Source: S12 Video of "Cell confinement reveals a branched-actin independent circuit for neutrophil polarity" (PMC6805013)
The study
The authors use human neutrophil-like cells (HL-60 cells differentiated with DMSO), with or without the WAVE or Arp2/3 complexes that build branched actin, and ask how these cells organise Rac activity, polarity and protrusion in different mechanical environments, including being squeezed under a PDMS roof.

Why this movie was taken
It shows wild-type cells, for comparison with mutants filmed in the same way. Cells sit on fibronectin-coated glass under a vacuum-controlled PDMS roof (described as under 5 µm high), in medium with 10 µM caged chemoattractant (fMLP), which UV light releases; the caption does not say when, or if, it was released here. The greyscale signal is PakPBD-mCitrine, a biosensor that binds active Rac; brighter areas suggest more active Rac, over a cytosolic background. Each frame is a single confocal plane. Two panels are side by side, apparently two fields of wild-type cells (not labelled). 301 frames cover 0 to 300 s, about 1 s apart. Scale bar 20 µm.

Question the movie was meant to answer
What kinds of protrusion do confined wild-type cells make, and how does the Rac biosensor signal relate to movement of the cell edge?

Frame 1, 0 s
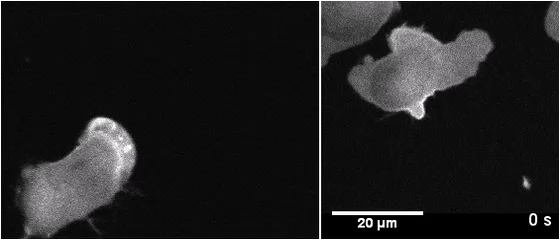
These neutrophil-like cells crawl by keeping a front and a rear distinct. In neutrophils generally, chemoattractant receptors activate Rac at the front membrane, Rac switches on the WAVE complex, and WAVE drives Arp2/3 to build the branched actin that pushes out a lamellipodium, while RhoA and myosin II contract the rear. Squeezing a cell under a roof can also raise contractility and intracellular pressure, so the membrane may instead bulge outward as a bleb. PakPBD-mCitrine binds GTP-loaded Rac, so its recruitment to the edge lets us ask whether these intact cells advance where Rac is active; Pak-type binding domains can bind active Cdc42 as well [PMC10234108], so part of the edge signal may not be Rac.

The cell in the left panel already looks polarised: a smooth, rounded cap at one end is rich in biosensor, and thin fibres trail from its sides and opposite end, probably retraction fibres. An arc of signal separates cap from cell body; it could be a ruffle or fold, or cortex left behind by a bleb. The main cell in the right panel is less committed, with several lobes. Rac sensor lines one broad lobe and a small bud, but another large lobe has no clear rim, so shape alone does not predict Rac activity. One frame cannot show which edges are advancing, nor whether fMLP has been uncaged.

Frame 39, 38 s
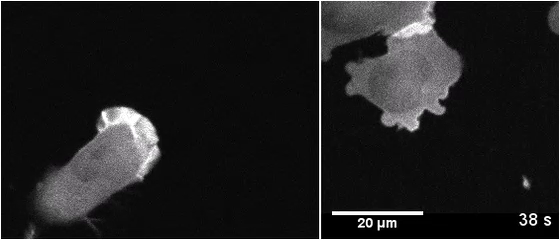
The left cell crawls steadily toward its Rac-rich cap, about 5 µm in 38 s, with its rear following, so front advance and rear retraction are coupled. Its broad, persistent front fits a lamellipodium driven by Rac, WAVE and Arp2/3, though actin is not imaged. The arc travels forward with the cell, making a ruffle or lamella boundary likelier than cortex left by a single bleb. Sensor also lines one flank for about 10–20 s without a new front forming there, so local Rac activity does not guarantee sustained advance. By 38 s the cap has become a mosaic of bright ridges and dimmer pockets, probably folds.

The right cell pulls in its large, rimless lobe while a sensor-lined lower edge spreads, then breaks into small rounded knobs. Several knobs elsewhere lack bright rims and may be pressure-driven blebs. Where it meets its neighbour, strong sensor signal builds from 19 s; Rac may be active in either cell, but overlap could contribute.

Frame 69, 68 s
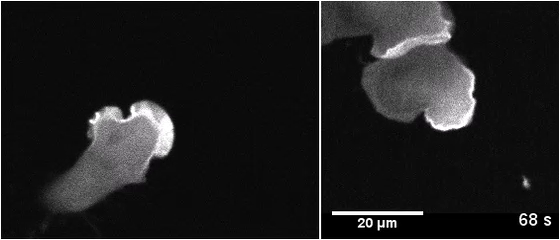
The right cell breaks symmetry and commits to one front. At 48 s it is still knobbly with little rim. By 53 s a small sensor-lined lobe has appeared, which then advances nearly 4 µm in 15 s as its rim brightens and spreads along the adjoining flank. Meanwhile the knobs elsewhere smooth away. Steady growth under a persistent Rac rim fits a WAVE–Arp2/3 lamellipodium, but does not prove one: WAVE-null cells filmed in the same way also push out smooth, sensor-bright lobes, and a bleb could have started this one. One strengthening Rac zone while other protrusions are lost fits positive feedback plus global inhibition, perhaps through membrane tension or competition for limited components.

The bright band at the contact now looks like the neighbour's own front: it continues beyond the contact and moves with that cell's edge. The new front forms away from this contact, possibly as a response to it.

In the left cell, the front splits from about 53 s. The smaller branch becomes patchy while the other merges into a broad, Rac-rich fan, so the cell is probably turning.

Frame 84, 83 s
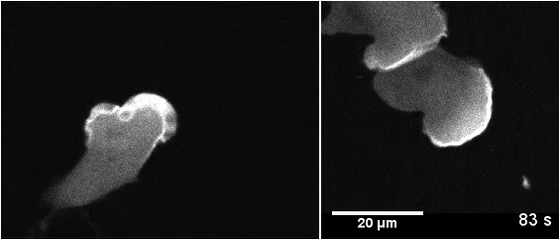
The right cell now completes its polarisation and starts moving as a unit. Its separate Rac-lined patches join into one continuous crescent by about 73 s, erasing the notch between them, and this front advances nearly 4 µm in 15 s. The opposite lobe only creeps until about 72 s, then withdraws by 2–3 µm with no sensor rim. Front growth therefore precedes fast rear retraction, perhaps because rising membrane tension or myosin II contraction engages the rear only once the front dominates; neither is imaged. Sensor signal also grades from front to rear inside the cell, possibly from active Rac on the upper and lower membranes, though cell thickness could contribute.

The neighbour keeps pushing along the contact, its Rac band thinning while a rounded, weakly rimmed lobe emerges at one end.

The left cell's front has not resolved: both branches stay Rac-rich and each advances by about 2 µm. It does shed one part of its front. The sensor leaves the flank below the larger branch, which withdraws by nearly 3 µm, so front identity is being narrowed from that side. By about 82 s the cleft between the branches closes over a small ring, perhaps trapped fluid or a macropinosome.

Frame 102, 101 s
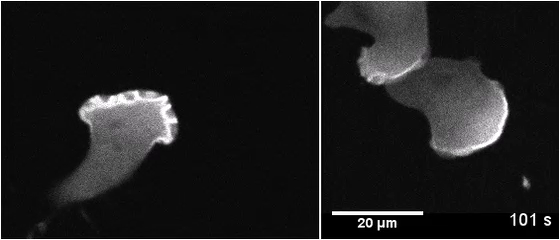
The right cell now migrates with front and rear in step: its Rac-lined edge advances 3–4 µm in 18 s while the rimless rear withdraws by about 2 µm. From about 86 s, a small knob without a bright rim bulges at the front's upper margin. Its quick appearance suggests a bleb where the cortex is weaker, but it gives rise to no new front, and the sensor rim beside it retreats toward the main crescent.

The neighbour advances about 2 µm along the contact, following the retreating rear, while its free flank pulls in by about 4 µm.

The left cell's two branches become one broad front. The cleft and the smaller branch both advance by 2–2.5 µm, while the crest of the larger branch stalls although it stays just as Rac-rich. Strong sensor signal therefore does not guarantee advance at a given spot; load from membrane tension or actin supply could also set the speed. The bright ridges are probably membrane folds or ruffles, which would also concentrate the sensor. The ring has gone by about 90 s, making a lasting macropinosome less likely, unless it left the focal plane.

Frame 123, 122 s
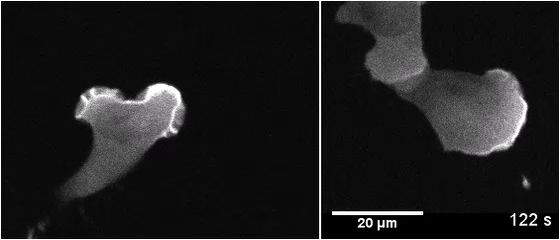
The right cell keeps migrating and shifts its front. Its Rac-lined edge advances about 4 µm, while from about 108 s a sensor-rimmed lobe grows at the front's upper margin and fills the notch beside the old knob, which fades by 115 s. The lower margin barely advances and its adjoining rear flank withdraws about 3 µm, so the cell is probably turning. By 122 s the lobe's rim is dimmer than the main crescent.

The neighbour loses its front: by 115 s the sensor band remains mainly along the contact, its free lobe becomes rounded and dim, and advance stalls. Fading Rac may remove the drive for branched actin. The intermediate signal beyond the contact could be overlap with the other cell's tail.

The left cell's merger was temporary. From 112 s its central lamella collapses by about 2 µm to the existing inner arc, while the flanking lobes, especially the smooth-rimmed one, push out. Sensor persists along this cleft, so Rac signal alone does not ensure protrusion; membrane tension or actin supply may also limit it.

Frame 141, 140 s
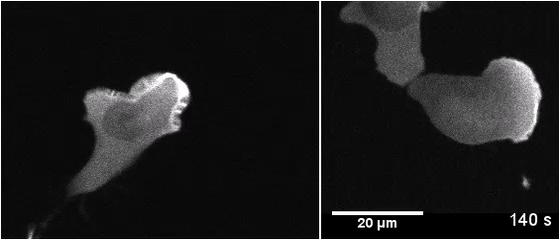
Both main cells now settle competition between parts of the front, and sensor and movement largely shift together. The right cell turns as its Rac zone slides around the edge: the sensor rim leaves the lower margin by about 134 s, keeping only a corner, and that margin draws in 2–3 µm. The upper lobe rises about 2.5 µm, but its rim brightens clearly only from about 137 s, so strengthening Rac may consolidate this advance rather than start it. The tail slides clear of the overlap, leaving the cells barely touching.

The neighbour starts to move its Rac to a new site. A small sensor-rich edge appears on its free flank, at the limit of the field, from about 124 s, while the contact band is still fading; that band is gone by about 131 s and the former front narrows to a blunt, rimless tip, now more like a rear. Losing contact is unlikely to be the cause, since the band fades first; competition from the new site is possible.

The left cell favours one branch, which fans out about 2.5 µm over a Rac-rich ridge, while the other loses its rim and withdraws slightly. The tail shortens too. A dark oval emerging in the body is probably the sensor-poor nucleus.

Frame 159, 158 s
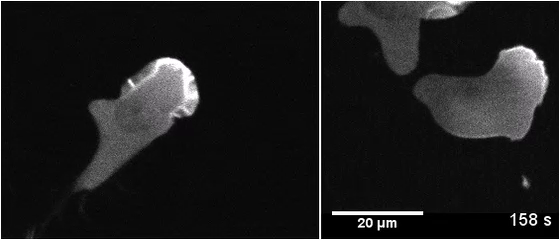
The neighbour reverses its polarity. The sensor-rich edge on its flank grows into a fan that spreads several micrometres from the side of its body, fastest after about 146 s. The old front stays rimless and withdraws about 2–3 µm, mostly after 150 s, opening a gap between the cells. The new Rac site was therefore established well before the old front withdrew, as in the right cell earlier, though the fan could belong to an unseen cell.

The left cell has resolved its competition: the winning branch advances about 3 µm, while the losing lobe, now smooth and without a rim, and the tail each draw in about 2 µm. In HL-60 cells forced to choose between two channels, fronts likewise compete until one retracts, with myosin gathering at the loser only after the decision [PMC10150694]. The sensor also leaves the lower corner by about 152 s, leaving one cap. From 152 s a bright bar, probably a membrane fold, stays put while the cell moves past, and the lamella behind it dims.

In the right cell, the turn continues. The upper lobe rises about 2.5 µm as its rim brightens and roughens, while the lower front edge loses its rim and a notch forms between them. The tail moves only about 1 µm, so the rear lags.

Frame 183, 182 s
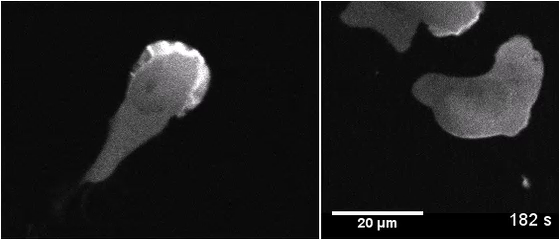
The right cell switches off its front. Its Rac rim fades from about 163 s, has lost nearly half its excess signal by 174 s and about three quarters by 182 s. The upper lobe still rises about 2 µm until 174 s, while the rim is dimming, then stalls and becomes knobbly as the last rim goes. Losing Rac probably removes the drive for branched actin, and pressure or existing actin may carry the last advance. No collision precedes the loss; in HL-60 cells, a local negative feedback at the front can shut Rac down [PMC10553818] and is a plausible cause here. With the tail nearly stationary, front and rear are no longer coupled, so the earlier turn has not led to sustained migration.

The neighbour shows the converse: its fan gains a crisp Rac rim and advances about 4 µm, while its rimless old front withdraws about 5 µm, fastest toward the end. This coordination supports a polarity reversal, although the brighter fan could still be an overlapping cell.

The left cell stays polarised. Its Rac-rich cap advances about 4 µm, the losing lobe is absorbed by 182 s, and the tail draws in about 2 µm, probably by rear contraction. Radial ridges come and go in the flanking lamella, which then narrows onto the arc, consistent with transient folds.

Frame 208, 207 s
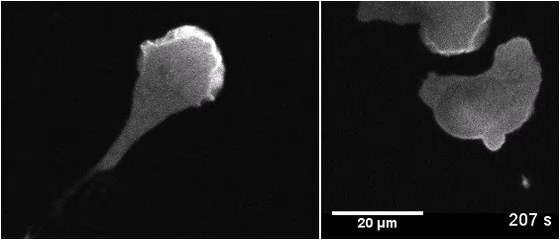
The left cell keeps migrating with front and rear coupled, while biasing its front to one side. The Rac-rich cap advances about 4 µm and the narrowing tail follows by a similar distance, leaving a long fibre probably still stuck to fibronectin. One front flank first spreads, dims into pockets and ridges from about 194 s, then shrinks to a small knob on the arc by 207 s. Meanwhile, the neighbouring Rac-rich part keeps advancing.

The right cell remains without a dominant front: its upper lobe stalls and its tail shortens by 1–2 µm, turning knobby. Between 199 and 203 s a small bud bulges from the lower margin, reaching about 3 µm by 207 s. Its sudden appearance suggests a pressure-driven bleb, but slight sensor enrichment could mark a nascent front.

The neighbour's fan advances about 4 µm toward this cell, and its old front collapses by about 6 µm, mostly before 199 s. A dimmer lamella now extends beyond part of its bright rim. The abrupt brightness step still permits two overlapping cells.

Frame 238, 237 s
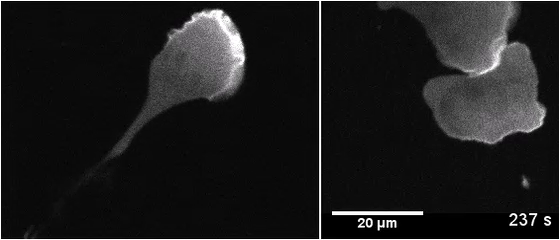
The left cell keeps migrating while shifting its front further to one side. Its Rac-rich cap advances 5–6 µm and the thinning tail follows by 3–4 µm, so rear retraction lags slightly. The flank knob is gone by 217 s and that margin shrinks to small ridges. On the opposite flank, a Rac-bright patch gives way from about 222 s to a smooth, dim lamella extending beyond the bright ridge. Its low signal may mean less active Rac, or simply less volume there.

The neighbour's fan advances about 4 µm and first touches the side of the right cell's upper lobe at about 223–228 s; by 232 s the contact is broad and its sensor band brightens, though overlap may contribute. Its old front withdraws several micrometres and the body becomes one tapered outline, favouring a true polarity reversal over two overlapping cells.

The right cell starts rebuilding Rac at its lower margin. The bud, which preceded contact, broadens and draws back into the body. A second small bump forms at the corner at about 225–229 s and acquires a sensor rim by about 232 s. This bump arises together with the first touch and away from it, so contact could have triggered or biased it, but one coincidence cannot show that. Both may have begun as blebs, and no sustained front exists yet.

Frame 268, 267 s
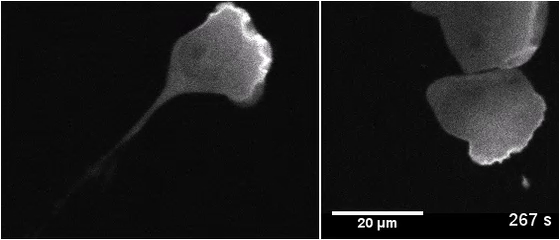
The right cell commits to a new front and moves away from the contact. By about 247 s its lower margin and corner bump have joined into one edge with a faint Rac rim. This front then advances nearly 5 µm, mostly after 252 s, as the rim sharpens and breaks into small ruffles. The rimless upper lobe withdraws by 5–6 µm over the same period, so front and rear are coupled again. The gradual, ruffled advance suits branched actin better than a bleb. The lower bud preceded contact, but the corner bump began with it, so touch may have helped this front win.

The neighbour's band stretches along the contact, then weakens by 267 s as a dark gap opens. Its body shifts about 6 µm toward the sensor-lined flank, so it is probably turning, perhaps steered by contact.

The left cell's front advances about 6 µm while its tail draws out into a thinner strand, suggesting lingering adhesion. A dent in its Rac-rich ridge deepens at 248–253 s, then partly refills. The dim flank lamella keeps advancing, at roughly 7 µm per minute around 250 s, with an edge dimmer than the cell body, so edge advance need not carry a bright rim.

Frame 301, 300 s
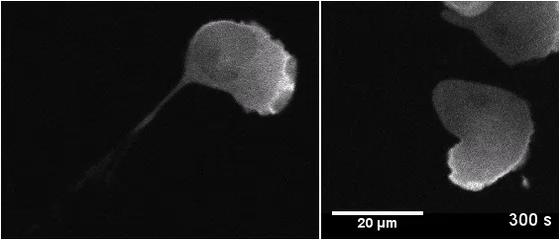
Both main cells now turn by relocating Rac within an existing front. The left cell's leading edge advances 5–7 µm, while its upper margin withdraws about 4 µm and loses its bright rim. The dim flank lamella gains strong sensor ridges from about 284–294 s, having already advanced steadily with little signal, so Rac may reinforce protrusion there rather than start it. The rear of the body follows by about 5 µm, but a thin fibre stays behind, its forked base probably adhering to fibronectin.

The right cell's front advances 5–6 µm and curls sideways as the sensor gathers at one corner and weakens on the opposite flank, which retracts. The rear moves less, bending the cell into a bean shape. The neighbour turns away, its sensor-lined edge leaving the field, so separation involves both cells. A bright, rounded profile over it from about 279 s is probably another cell.

Overall, sustained advance mostly accompanies Rac-rich, lamellipodium-like fronts and knobs are brief. In the left cell the brightest edges almost never retract and move outward fastest, about 10 µm per minute, though rim signal accounts for only part of the variation in speed.

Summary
Neutrophil-like cells crawl by confining active Rac to a front while the rest of the cell follows. In neutrophils generally, Rac drives WAVE–Arp2/3 actin assembly and RhoA–myosin II contracts the rear; only the Rac sensor is reported here, and Pak-type domains can also bind Cdc42 [PMC10234108].

The left cell is polarised throughout. Its front splits from about 53 s, briefly merges by 101 s, divides again from 112 s, and resolves to one cap by 158 s. It then migrates and turns, drawing its tail into a thin, probably adherent fibre by 300 s.

The right cell begins with several lobes and commits to one Rac-lined front between 53 and 83 s. It turns from about 108 s and loses its Rac rim gradually, from about 163 s to beyond 182 s. It stalls with a dim upper lobe, then builds a new front at its lower margin, clearly advancing at 252–267 s and curling sideways by 300 s.

The neighbour's new Rac-rich edge appears on its flank at about 124 s, before its contact band is gone at 131 s. The edge grows into a fan and the old front withdraws, most likely a polarity reversal.

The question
Partly answered. The confined cells mainly make broad, ruffling, lamellipodium-like fronts, plus brief knobs that may be blebs. Edge movement follows the sensor: in the left cell, edges dimmer than the body mostly retract (median −4 µm/min), while the brightest advance at about 10 µm/min and almost never retract (rank correlation 0.59). The right cell's fronts behave the same way at 56–141 s and 283–300 s, but the relation disappears while it is stalled (149–221 s).

The match is imperfect. The larger branch of the left cell stalled at 83–101 s while still Rac-rich, and some dim edges advanced. A Rac rim also does not identify the protrusion: WAVE-null cells filmed in the same way push out smooth, sensor-bright lobes. Actin, membrane and myosin were not imaged, folds can concentrate sensor, few cells were filmed, and uncaging is unknown. Rac therefore correlates with protrusion, but cause and protrusion type remain unproven.

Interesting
1. New fronts precede loss of the old end. The right cell's rear only crept before about 72 s, then withdrew quickly once the crescent had joined; the neighbour's new edge (124 s) preceded most withdrawal of its old front (after 150 s). In neutrophils, protrusion raises membrane tension, which inhibits actin assembly elsewhere [PMC4900667], and could link the two. Moderately sure of the order, unsure of the cause. Test with a tension probe, a myosin reporter and blebbistatin.

2. Advance slightly leads the sensor. In the left cell's front, changes in edge speed come about 6 s before changes in rim signal, in both halves of the movie, though weakly (correlation about 0.2). The flank lamella is an extreme case: it advanced while dim from about 250 s and brightened only at 284–294 s. Rac might reinforce existing protrusions, or fresh lamella may simply be thin. Low to moderate confidence. Test by imaging actin with a membrane or volume marker and taking ratios.

3. The right cell twice built a front away from its neighbour after contact. The first appeared at about 53 s, some 40 s after first touch; the second grew partly from a bump that arose at 225–229 s, together with the second touch, although a nearby bud had preceded it. Contact might bias polarity, but with two events confidence is low. Compare many isolated and colliding cells, with uncaging recorded.

